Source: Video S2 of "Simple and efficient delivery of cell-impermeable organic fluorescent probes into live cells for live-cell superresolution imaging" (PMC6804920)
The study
The authors test peptide carriers, including one called PV-1, for bringing organic fluorescent probes that do not cross the cell membrane by themselves into live cultured cells, and use such probes for structured illumination microscopy (SIM), a superresolution method.

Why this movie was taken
It is part of the live SIM imaging of single organelles. Live human U-2 OS cells were incubated for 1 h with PV-1 (4 µM) and a tubulin probe (5 µM), a dye joined to a docetaxel-based group that binds microtubules. Green is the probe, so it marks microtubules. The dye is probably Atto 488, judging from the green display; the paper also lists Atto 565 and Alexa 647 versions for this experiment. The single panel is an enlarged boxed region of a larger SIM image. The printed clock runs from 00:00 to 04:15 (min:s), which over 52 frames is about 5 s per frame; "7 frames/s" appears to be the playback speed. Scale bar 1 µm, from the matching figure.

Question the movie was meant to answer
What do the labelled microtubules do over several minutes, and how does the fluorescence signal behave during repeated SIM imaging?

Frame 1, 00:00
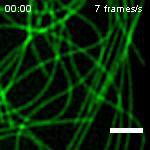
The U-2 OS cell has a dense interphase-type microtubule network here, and the probe has reached it, since the filaments stand out sharply against a dark cytoplasm. That contrast suggests most of the detected probe is bound to polymer rather than free or trapped in endosomes, as expected if PV-1 delivered it to the cytosol. Microtubules are hollow, 25 nm tubes of αβ-tubulin that normally grow and abruptly shrink at their plus ends, while kinesin and dynein motors move cargo along them and can bend or slide them. In this patch, under 5 µm across, several run nearly parallel in a loose array beside a filament-poor area, perhaps near the cell margin. Others cross obliquely or curve, which suggests bending forces or confinement by their surroundings. The brightest nodes and short segments are probably crossings or bundles that SIM cannot split, so they need not be physical links. A few filaments seem to stop inside the field, but these could be true ends or places where they leave the focal plane. The docetaxel group binds β-tubulin inside the lumen and, as known for taxanes, can stabilize the lattice, so dynamics may be damped. The movie will test whether filaments still move, grow or shrink, and whether the signal survives repeated exposure.

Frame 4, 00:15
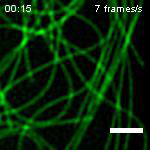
The network is bending and rearranging while its polymer persists. A short microtubule with an apparent free end swings toward the fan of filaments beside it, its tip travelling nearly 0.5 µm in 15 s (about 30 nm/s) with no clear change in length. Its far end moves much less, so it pivots, and its crossing slides steadily along the oblique microtubule beneath or above it. That bright crossing is therefore not a fixed link, supporting the earlier reading. Another oblique microtubule sags, and its junction with a curved neighbour shifts toward the parallel array. Within that array, neighbouring filaments draw together until SIM barely separates them.

The filament tip at the probable cell margin hardly moves, which argues against stage drift. The steady direction suggests pushing or pulling by motors, cargo or actomyosin flow more than thermal jitter alone, though none is labelled. No growth or shrinkage is convincing yet, which fits taxane stabilization but is too brief to show it. The probe signal shows no obvious loss.

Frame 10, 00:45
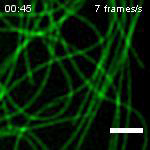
The network is now exchanging neighbours, with bundles loosening and re-forming while most filaments persist. In the parallel array, a thick strand opens within about 15 s into two microtubules up to 0.25 µm apart, while two other filaments nearer the probable margin close into one unresolved strand. Many of these contacts are therefore transient alignments rather than stable crosslinked bundles. The strongly bowed microtubule straightens, and its crossing slides nearly 0.2 µm along the oblique filament. Microtubules are stiff, so a bend relaxes when a motor, cargo or surrounding force lets go, which is probably what happened here.

The short free-ended microtubule has stopped swinging, so its earlier motion was a brief episode rather than a steady pull. A near-horizontal filament that crossed into the array loses its last 0.4 µm or so between 00:40 and 00:45. Shrinkage could do that even on a taxane-bound network, but so could the end tilting out of focus. The filaments already carry about 10% less probe signal than at 00:00, with no loss of sharpness to suggest defocus, so the dye is probably beginning to bleach.

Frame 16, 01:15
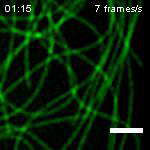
One long microtubule is being hauled sideways, and the movement spreads along its length. Between 00:45 and 00:50 its middle, which had run obliquely into the parallel array, shifts by roughly 0.4 µm and kinks where it meets the curved neighbour, at close to 100 nm/s. Its outer part follows more slowly: its crossings with the filaments near the probable margin slide about 0.5 µm over 30 s, and its outer arc draws inward. Because microtubules are stiff, a local pull is passed along the filament, so the arc may be giving up slack. A motor or moving cargo is the likeliest source; a nearby filament end stays within about 0.1 µm, so drift or wholesale flow explains little of it.

The crossed filaments are not dragged along, so these crossings also slip. The tip of the short free-ended microtubule edges about 0.1 µm further in the direction of its first swing by 01:00, then rests; at 00:55 its end briefly touches the curved filament beside it. The shortened near-horizontal filament stays short through 01:15, fitting damped dynamics without proving it. Probe signal on the filaments is now about 13% below its starting level and still as sharp, as expected from gradual bleaching.

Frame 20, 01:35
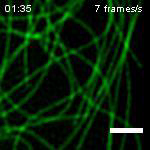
The network keeps trading alignments, and its brightest junctions prove to be overlaps. The bright node where the hauled microtubule meets its curved neighbour is a single strand again at 01:25, then comes apart: by 01:35 two filaments, a bowed one and a straighter one, lie about 0.3 µm apart and each is dimmer than the node was. Meanwhile the bowed filament's lower course swings about 0.2 µm away from the oblique one and settles against the near-horizontal filament. In the array, a broad strand opens while filaments just beside it draw together. Such local, opposed shifts fit separate motor or cargo forces better than one common flow.

The near-horizontal filament, short until 01:15, seems to reach the array again at 01:25 and 01:30, then stops short. Tilting through focus explains this most simply, but brief growth and shrinkage remain possible. Probe signal on the filaments keeps sliding, to about 16% below its starting level, with the network just as sharp. Bleaching of the bound dye therefore remains the likeliest cause.

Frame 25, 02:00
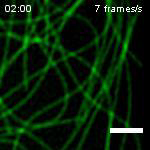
The inner network now shifts together, slightly, while individual microtubules still bend and part. Most inner filaments and crossings, including the bright short segment, move about 0.1 µm in the same direction over 25 s (about 4 nm/s), roughly parallel to the probable margin. The filament end at that margin stays put, so stage drift is unlikely. Slow movement of the surrounding cytoplasm or actin probably adds to the separate local forces I favoured earlier.

Against this, the bowed microtubule and its straighter neighbour separate along most of their length, after briefly closing up around 01:45, and end about 0.3 µm apart. An arched microtubule beside the array peels away from it by over 0.1 µm at 01:45 and is back against it by 01:55, so a local push or pull was soon released.

A short filament beside the bright segment seems to lengthen by about 0.3 µm to the next crossing at 02:00. Growth is possible, but one frame cannot exclude refocusing. The near-horizontal filament reaches the array again, favouring focus changes there. Filament signal has lost about a quarter of its starting level without blurring, so bleaching is now clear, although every filament can still be followed.

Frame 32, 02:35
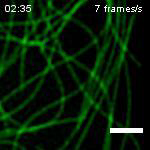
The inner network keeps creeping as a unit while separate microtubules close up or splay within it. Most inner crossings move another 0.1 µm or slightly less in the earlier direction, at 2-3 nm/s and so a little slower than before, whereas the filament end near the probable margin moves much less. The continued one-way motion strengthens the case for slow cytoplasmic or actin flow.

Local forces still act on top. The bright segment joins the filament beside it into a continuous strand about 0.6 µm long. Its sharp hook is probably two overlapping microtubules, since one stiff tube rarely bends that tightly. A nearby oblique strand broadens and dims from 02:20, as a loosening bundle would, although motion or focus blur could contribute. Lower in the array, separate filaments close into one wedge.

The short free-ended microtubule loses its overhang mainly because the crossing slides toward its tip, so this is not clear shrinkage. After over 30 exposures, filament signal is down by about 28% while the network stays sharp, so the dye is bleaching but the labelled polymer persists.

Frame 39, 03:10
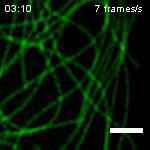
The slow creep now involves the array as well as the inner network, while bundles loosen and tighten within both. The array and outer arc shift inward by 0.05-0.1 µm, and most inner filaments move about 0.05 µm with an inward component too, so the two sides travel broadly together. The filament end near the probable margin also moves inward by 0.05-0.1 µm, so it is a less fixed reference than I claimed. A shared step this small could include some stage drift, but it also fits slow inward cytoplasmic or actin flow. Local motion is clearer: at 02:40 the lower end of the short free-ended microtubule jumps about 0.15 µm toward the array, then mostly returns, which fits a brief motor or cargo force.

In the array, a thick strand and the wedge below it separate from about 02:40 into thin, near-parallel microtubules, while filaments nearer the margin close together above their bright crossing. The broadened oblique strand tightens again by 03:10, so its loosening was reversible.

The gap beside the bright segment returns at 02:40, weakening the case for growth there. Filament signal is about a third below its starting level, most visibly on the thin outer filaments. They stay sharp, so bleaching explains this better than a focus change.

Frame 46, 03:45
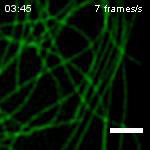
The array is being drawn further inward, while the microtubules in it splay and their contacts slip. Most array crossings and the outer filaments move about 0.15 µm, partly along the probable margin and partly away from it, yet the filament tip there swings roughly 0.1 µm outward, mostly after 03:35. These opposed movements rule out uniform drift as the full explanation and fit slow cytoplasmic or actin pulling plus local forces. The array now resolves into several thin, near-parallel microtubules, although beside them two strands close into one straight line.

The short free-ended microtubule pivots again, its lower end sliding about 0.25 µm along the oblique filament at an average of 7 nm/s, much slower than its first swing.

The bright hook opens at 03:20, then returns as a smooth arch. That continuity makes a sharply bent microtubule more plausible than I allowed, though overlap remains possible.

I see no convincing growth or shrinkage. Filament signal is about 36% below its starting level, falling steadily with no loss of sharpness. The dye is therefore bleaching, but the remaining signal is enough to follow individual microtubules.

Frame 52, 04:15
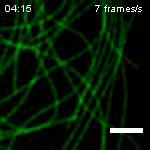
Much of the network now shifts together while local contacts keep rearranging. Most crossings move about 0.1 µm inward and parallel to the probable margin. The filament tip there goes too, by 0.1-0.15 µm, reversing its outward swing. In the wider view of this cell (Video 1), isolated filament ends further along the margin move from about 0.03 to 0.09 µm in the same direction. Some of the shared step could therefore be stage drift, but the unevenness fits movement of the network or margin as well.

Local motion remains. The contact between a curved inner microtubule and the oblique filament slides nearly 0.2 µm more than its neighbours. From 03:55 the bright arch again joins the neighbouring crossing in a continuous strand. Near the array, the near-horizontal filament's overhang shortens by about 0.2 µm, but its earlier reappearances make focus change as plausible as shrinkage.

Over 04:15, bending, sliding and changing overlaps thus outweighed any convincing growth or shrinkage, consistent with taxane stabilization, though no probe-free control is shown. After 52 frames the filaments have lost about 40% of their displayed probe signal, steadily and without blurring, so the dye has bleached substantially. The network persists and its filaments can still be traced.

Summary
The U-2 OS cell holds a dense array of probe-labelled microtubules, stiff polymers that motors, cargo and surrounding cytoplasm can push, pull and slide. Most filaments persisted, but their arrangement kept changing. By 00:15 a short free-ended microtubule swung nearly 0.5 µm while its crossing slid along another filament. Between 00:15 and 00:45 a thick strand in the parallel array opened into two microtubules. From 00:45 to 00:50 one filament shifted sideways by about 0.4 µm, and its outer arc followed over 30 s. The bright junction it made then separated by 01:35. From about 01:35 to 02:35 the inner network crept together at roughly 2-4 nm/s, and by 03:10 the array was moving inward too. By 03:45 the array had splayed into thin filaments, and by 04:15 much of the patch had shifted inward again. Meanwhile the probe signal faded steadily. Local forces therefore probably act on top of a slower shared motion, although no motor, cargo or actin is labelled.

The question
The movie largely answers this. Labelled microtubules bend, slide past each other and change overlaps for over four minutes (compare 00:00, 00:45, 02:00 and 04:15). No growth or shrinkage was convincing: the near-horizontal filament's end vanished at 00:45 but reappeared by 01:25, so focus change is as likely. That fits docetaxel-based stabilization, but without a probe-free control it cannot show it. The signal falls from the start: displayed filament intensity drops by about 10% at 00:45, 24% at 02:00 and 40% at 04:15. The filaments stay equally sharp, and the wider view of the same cell (Video 1) also dims, by about 30-40%. Progressive bleaching therefore explains the loss better than focus change, although slow loss of probe is not excluded. Even so, the filaments can be followed through all 52 frames.

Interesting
Inner crossings ended roughly 0.5 µm from their starting points, against 0.2-0.3 µm for the filament tip near the margin. In the wider view most of the network shifts inward unevenly, while one isolated filament end at the margin moves only about 0.1 µm. Stage drift therefore probably explains only a small part, and slow cytoplasmic or actin flow may carry the network. I am fairly sure the displacement is uneven, but not of its cause, and tip growth could mask movement. Actin and adhesion markers, fiducial beads and myosin inhibition would test it.

One microtubule was hauled sideways at nearly 100 nm/s without dragging those it crossed, and several bundles loosened and re-formed. Crosslinking here may be weak or short-lived. I am confident of the slippage, less of its explanation, since some contacts may lie at different depths. Imaging cargo, motors and crosslinkers in 3D, with motor inhibition, would help.

The bright segment became a smooth, tight arch by 03:45. A single microtubule bent so sharply might suffer lattice damage, or taxane binding might alter its stiffness. I am unsure because overlap remains possible. Correlative electron microscopy and a tagged-tubulin control would distinguish these.

